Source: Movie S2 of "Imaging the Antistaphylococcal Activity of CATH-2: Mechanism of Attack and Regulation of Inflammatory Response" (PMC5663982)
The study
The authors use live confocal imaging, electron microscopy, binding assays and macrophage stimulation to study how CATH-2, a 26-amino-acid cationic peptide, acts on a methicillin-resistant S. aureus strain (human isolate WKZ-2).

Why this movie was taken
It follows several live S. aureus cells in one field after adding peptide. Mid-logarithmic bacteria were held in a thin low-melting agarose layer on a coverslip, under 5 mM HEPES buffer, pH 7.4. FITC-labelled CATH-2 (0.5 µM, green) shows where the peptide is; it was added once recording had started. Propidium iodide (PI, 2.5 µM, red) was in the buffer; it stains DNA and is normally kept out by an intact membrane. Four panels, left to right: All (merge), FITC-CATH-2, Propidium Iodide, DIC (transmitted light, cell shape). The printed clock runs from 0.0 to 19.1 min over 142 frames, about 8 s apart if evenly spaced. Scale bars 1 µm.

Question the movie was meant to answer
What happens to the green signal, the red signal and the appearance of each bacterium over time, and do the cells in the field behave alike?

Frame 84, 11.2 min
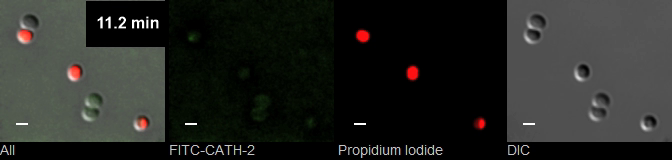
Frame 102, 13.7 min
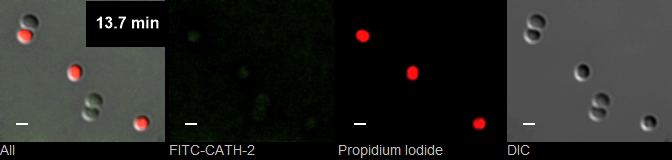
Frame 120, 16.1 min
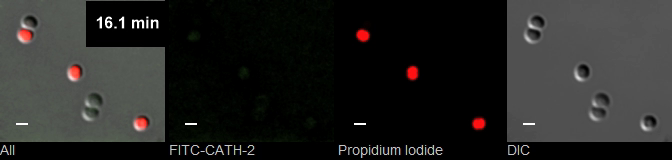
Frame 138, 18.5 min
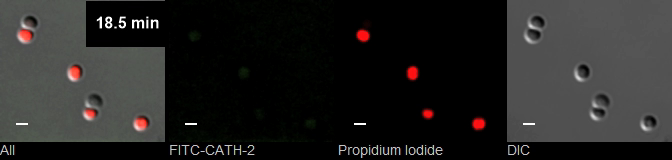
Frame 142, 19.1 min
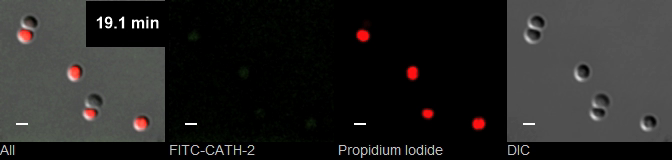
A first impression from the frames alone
A cell contracts slowly and fully but admits very little PI. Frames: between about 14.3 and 15.3 min this daughter becomes smaller and darker in DIC. A very faint PI signal follows over its own body near 15.7 min and remains faint at 19.1 min, while the later-opening lower daughter becomes bright in about two minutes. Established: small solutes can pass lesions too small for PI. Inference: this may be a distinct failure mode, with turgor lost through small or few lesions because peptide was scarce. Less accessible DNA, or scattered light from its bright neighbour adding to a true signal, could contribute. A PI-only assay would miss or misdate this cell.

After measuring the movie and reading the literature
One dying bacterium shrinks but barely stains red
In one of five bacteria that shrank under an antimicrobial peptide, shrinkage was as large as in the others but the red dye that marks a broken membrane entered only in trace amounts during the remaining 3.4 minutes of recording; why is untested.

What cannot be tested comes first: this is one cell in one recording, with clipped display data and no DNA counterstain, potential dye or peptide-free control. The cause of the effect is therefore open. Movie S1 is no replicate, being the bottom-right cell of the same recording.

What is seen is solid. Five of six bodies shrink after FITC-CATH-2 binds. In four of the five, PI fills the cell within about 0.3 min of shrinkage. The exception, 1 of 5, is the upper sister of the upper pair. Near 14.8 min its free edge moves in by 1.36 px and its DIC contrast rises from 61 to 78. Edge movement alone would not prove shrinkage, since the lower pair's upper cell moved 0.7 px when its sister shrank; that cell's contrast did not change. Drift is excluded by registration. The shrinkage is the slowest of five, clearly by edge (1.07 versus 0.41 min or less), less so by contrast (0.88 versus up to 0.63 min).

PI appears over its own body at frame 117 and ends at 13 of 255. Control spots around the saturated sister stay at 0-0.4, so it is not spill. Entry is some 25-60 times slower than in the other four.

Why is less clear. PI decelerates with a 1.4-min time constant, though unevenly and without a final plateau. A constant small hole should give a steady rise, so either the leak closes or little nucleic acid is accessible. These cannot be separated. The apparent 0.9-min delay between shrinkage and PI is insecure: Fig. 2B, read by eye against Movie S1, suggests a hidden display floor that would erase it.

Peptide scarcity is suggestive, not shown. This cell's green fell from 22 to 5 over frames 57-65 as its sister opened and brightened, then lay at the display floor until shrinkage. Yet it was already fading, and green fades in the lower pair before either cell opens. Low peptide also does not predict the outcome: one cell opened at low green and stained brightly, another reached the floor and never failed. A little green returned after shrinkage.

The paper calls shrinkage and permeabilization simultaneous, and Fig. 2 plots one other dividing cell whose halves fill at different speeds to similar levels. Peptide sinks in dying E. coli and dye lag are known. What remains new is one S. aureus cell that shrank fully while staining only faintly, not found in ten searches of open papers.

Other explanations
1. Little PI-accessible nucleic acid (anucleate, compacted or degraded DNA, or nucleoid outside the optical section), about 35%. For: PI slows with an ordinary time constant to a low level, and tau does not depend on the display floor. Against: 4 of 4 other opened cells, including its sister, stain to 217-255; slow shrinkage is not explained. Untestable here.
2. Display scaling as main cause, about 10%; a near-certain contributor. For: hidden floor and saturation at 255; the lag disappears with an 8-10 unit floor. Against: with that floor UU is still about 24 units against at least 217-255, and a floor does not change slopes.
3. Leak only across the shared septum, about 5%. Earliest PI centroid about 1 px nearer the sister, within noise and compression bleed.
4. Spill or scatter from the sister, under 3%. Against: separate blob, clean control spots, sister long saturated.
5. Focus drift or tilt, under 3%. Against: other cells unchanged at the time; lasting step.

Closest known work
Nearest: PMC5663982 (source, opened in passages): same cells, shrinkage together with PI entry. What is left as new is one cell in which full shrinkage is accompanied by only trace PI.
PMC6298785 (opened in passages; LL37 on E. coli): dying cells absorb and retain labelled peptide and spare others; shrinkage synchronous with uptake. Same: peptide sink. Differs: E. coli; no weakly stained shrunken sister.
PMC12467774 (opened in passages; review): peptide sequestration by dead cells is a general mechanism.
PMC11774018 (opened in passages; LL37): dye signals lag true death. Differs: no shrink-without-stain case in passages read.
PMC13628624 (opened in passages; photodynamic treatment): S. aureus cells vary mainly in duration of PI uptake after onset. Differs: other insult, no shrinkage comparison seen.
PMC5021996 (opened in passages; CATH-2 on E. coli): peptide, then PI. Differs: organism.
PMC6737244 (opened in passages): labelled cathelicidin enters S. aureus with little killing.
PMC7168298 (not opened, abstract only): bulk potential-dye assay of membrane-active peptides in S. aureus.
Barns and Weisshaar (LL-37, B. subtilis): known only through the source's citation; not found by search.

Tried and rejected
Neighbour spill: rejected by control spots and neighbour area. Drift: rejected by registration. Repeated frames: none. Linear slow influx: fits far worse than a decelerating rise. Movie S1 as a replicate: same cell. The 0.9-min lag as firm evidence of staged failure: a plausible display floor removes it. Septal entry: centroid shift too small. Edge position as a shrinkage measure on its own: LU moved 0.7 px without contrast change. Peptide transfer as the sole cause of UU's green loss: UU green was already falling (26.6 at frame 53, 22.3 at 57) before its sister's green jumped at 59, and LU fades from about 39 to 11 while its sister is still closed, so bleaching or general depletion contributes.

